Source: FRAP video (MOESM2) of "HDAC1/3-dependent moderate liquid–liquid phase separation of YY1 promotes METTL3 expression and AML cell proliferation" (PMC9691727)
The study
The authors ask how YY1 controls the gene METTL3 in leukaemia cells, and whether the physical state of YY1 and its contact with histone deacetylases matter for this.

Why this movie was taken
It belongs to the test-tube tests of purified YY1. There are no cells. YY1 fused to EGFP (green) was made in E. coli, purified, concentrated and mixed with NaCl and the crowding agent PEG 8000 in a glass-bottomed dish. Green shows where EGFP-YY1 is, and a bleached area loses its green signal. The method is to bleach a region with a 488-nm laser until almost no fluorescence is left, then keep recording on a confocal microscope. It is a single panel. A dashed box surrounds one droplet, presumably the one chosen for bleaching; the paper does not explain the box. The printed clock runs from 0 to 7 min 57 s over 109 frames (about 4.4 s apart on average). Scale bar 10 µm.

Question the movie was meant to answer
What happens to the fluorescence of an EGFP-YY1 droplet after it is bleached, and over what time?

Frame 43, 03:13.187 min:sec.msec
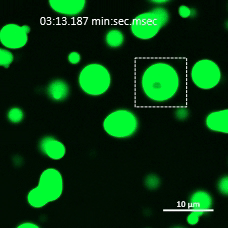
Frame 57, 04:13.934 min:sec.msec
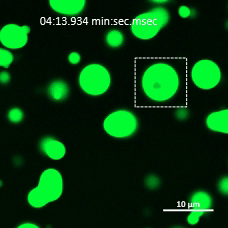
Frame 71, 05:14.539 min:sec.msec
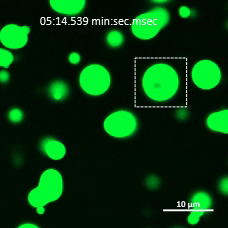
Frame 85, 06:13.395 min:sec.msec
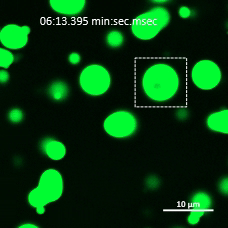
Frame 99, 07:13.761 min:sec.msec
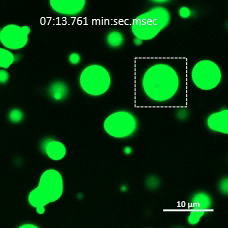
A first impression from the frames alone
Small droplets fuse with each other in minutes, but small droplets on big bodies remain as bumps. Seen: a pair that arrived together lost its waist between 2:52 and 5:15, whereas the bump on the large droplet (from about 2:01) and the one on the lobed body (from about 4:55) still protrude at 7:57. Established: a small drop joining a large one should be driven strongly by its high curvature. Inference: bodies already resting in the dish may have an aged or stiffer surface, while newly arrived ones are more fluid; alternatively contact is only partial in depth. Droplet age as the hidden variable is a guess.

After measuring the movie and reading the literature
Touching YY1 droplets fill necks but stay lumpy
At all four droplet contacts that could be measured in this movie the neck widened over minutes but none had become a ball by the end, so the proposed split between fluid new droplets and stiff old ones is not seen.

What cannot be tested comes first. There is no z-stack, no coated-glass control, no second colour, no record of droplet age and no second movie, so no cause can be established here.

The first reader proposed that newly arrived droplets fuse with each other while small ones on resting hosts stay as bumps. The parts hold; the contrast does not. Both bumps persist to the end and the pair's waist does fill, with a time constant near 133 s. But the pair was judged by its waist and the bumps by their protrusion. With both measures applied to all, necks widen at 4 of 4 measurable junctions and 0 of 4 becomes round.

After drift correction the two bump necks widen from 1.35 to 1.96 and from 1.52 to 1.69 µm, and the pair from 1.65 to 2.22 µm, at all three thresholds tried. The pair is not free: it is part of a three-lobed cluster that settles beside the scale-bar droplet and ends as a rod. The lobed body, there from the first frame, fills its waist with a time constant near 97 s, then keeps an axis ratio of about 1.68. Resting material can therefore flow, at least in this one body.

Several measurements go against a clean arrest. Two of three tips retract by 0.1-0.3 µm, and the pair's neck is still widening. An isolated small droplet loses about as much apparent radius, so this may be dimming, and dimming could also make false plateaus. The lobed body's area and the upper-left bump's brightness rise, so focus or height changes. Simulated spheres that only touch show a false neck, so contact in depth remains open for the bumps.

The most likely reading is slow, incomplete coalescence of one kind, from gel-like material in about 7% PEG 8000, adhesion to glass, or both. I cannot choose. FRAP does not help: the scale is clipped and the paper's own curve reaches only about three quarters. One pair in Fig. 5C rounds within 22.8 s, so intrinsic arrest of all YY1 droplets is unlikely; age, surface or preparation could differ, and the Methods do not say.

The source paper does not mention incomplete rounding. Incomplete fusion in PEG 8000 is published for FUS and partly fused shapes are predicted by simulation. What is left is an unremarked YY1 example: a modest caution about a movie offered as evidence of liquid behaviour.

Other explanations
1. Aged hosts, fluid newcomers (first reader), about 10%. Against: the resting body's neck tau is 97 s and the newcomer pair's 133 s (sizes and contact times differ, so no ranking); the pair does not round; both bump necks widen. The newcomer cluster also stayed beaded about 13 s, centres 2.0-2.3 µm apart (depth unknown). For: the pair's neck alone is still widening at the end. An age effect shared by all droplets is not excluded. N = 1 newcomer pair.
2. Partial contact in depth for the bumps, about 20%. For: false necks in simulation, brightening of the upper-left bump, no z-stack. Against: gradual widening at 3 thresholds, also with the threshold tied to the bump's own peak.
3. Slow viscous relaxation, not finished, about 15%. For: two tips retract by 0.1-0.3 µm and the pair's neck still widens. Against: the lobed body's axis ratio is flat from about 4 min, and the smallest bump should relax soonest but protrudes after about 3 min.
4. Saturation, focus or dimming makes the whole neck trend, about 5%. For: clipping, area and brightness changes. Against: the lobed body's waist centre, axis ratio and solidity change together while a round droplet's axes change by less than 0.25 µm, and apparent dimming would narrow necks.
The rivals overlap; percentages are rough.

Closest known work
Nearest: PMC6406554 (opened): FUS droplets in 150 mg/mL PEG 8000 show nearly arrested, incomplete fusion and slow, partial FRAP. Same: PEG 8000, incomplete fusion, slow FRAP. Differs: FUS, about twice the PEG, suspended droplets in optical tweezers. What is left as new: only that it is YY1, at about 7% PEG, on glass.
PMC8924231 (opened): simulations in which bonds strengthening faster than coalescence give partly fused, non-round condensates. Differs: simulation; material cause known there, unknown here.
PMC9706566 (opened): polyA RNA droplets fuse to spheres yet mix slowly; cites incomplete fusion of long polyA with Mg and PEG.
PMC11788481 (opened): simulated kinetic arrest of merger.
PMC8514506 (opened): viscoelastic relaxation governs fusion rate.
Two searches naming YY1 returned only the source paper for YY1 droplets; the search covers titles and abstracts only.

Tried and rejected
Dropped from the first draft: 'the pair does not shorten' (drift-corrected tip moves 0.19-0.26 µm) and 'FRAP nearly complete' (clipped; paper's own curve about three quarters). Not counted as junctions: top-centre small bump from about frame 95 (still protruding, out of focus), left-edge bump (out of focus and brightening), top-centre body and lower-left body with blurred neighbours, upper-right newcomer beside a dim neighbour; late pair of frames 101-109 (depth unknown). None of these became round in view, but they are not evidence. Scale-bar droplet shape: crossed by the printed bar, so only the part below the bar was used; in the drift-corrected retest the neck centre line lies at rows 214-217, and the bar occupies rows 208-211. Discarded: clipped shape values in a check and a misplaced FRAP window in a check, redone in checks. No rounding event exists in the movie to act as a positive control; Fig. 5C (viewed only, not measured) is the only one.

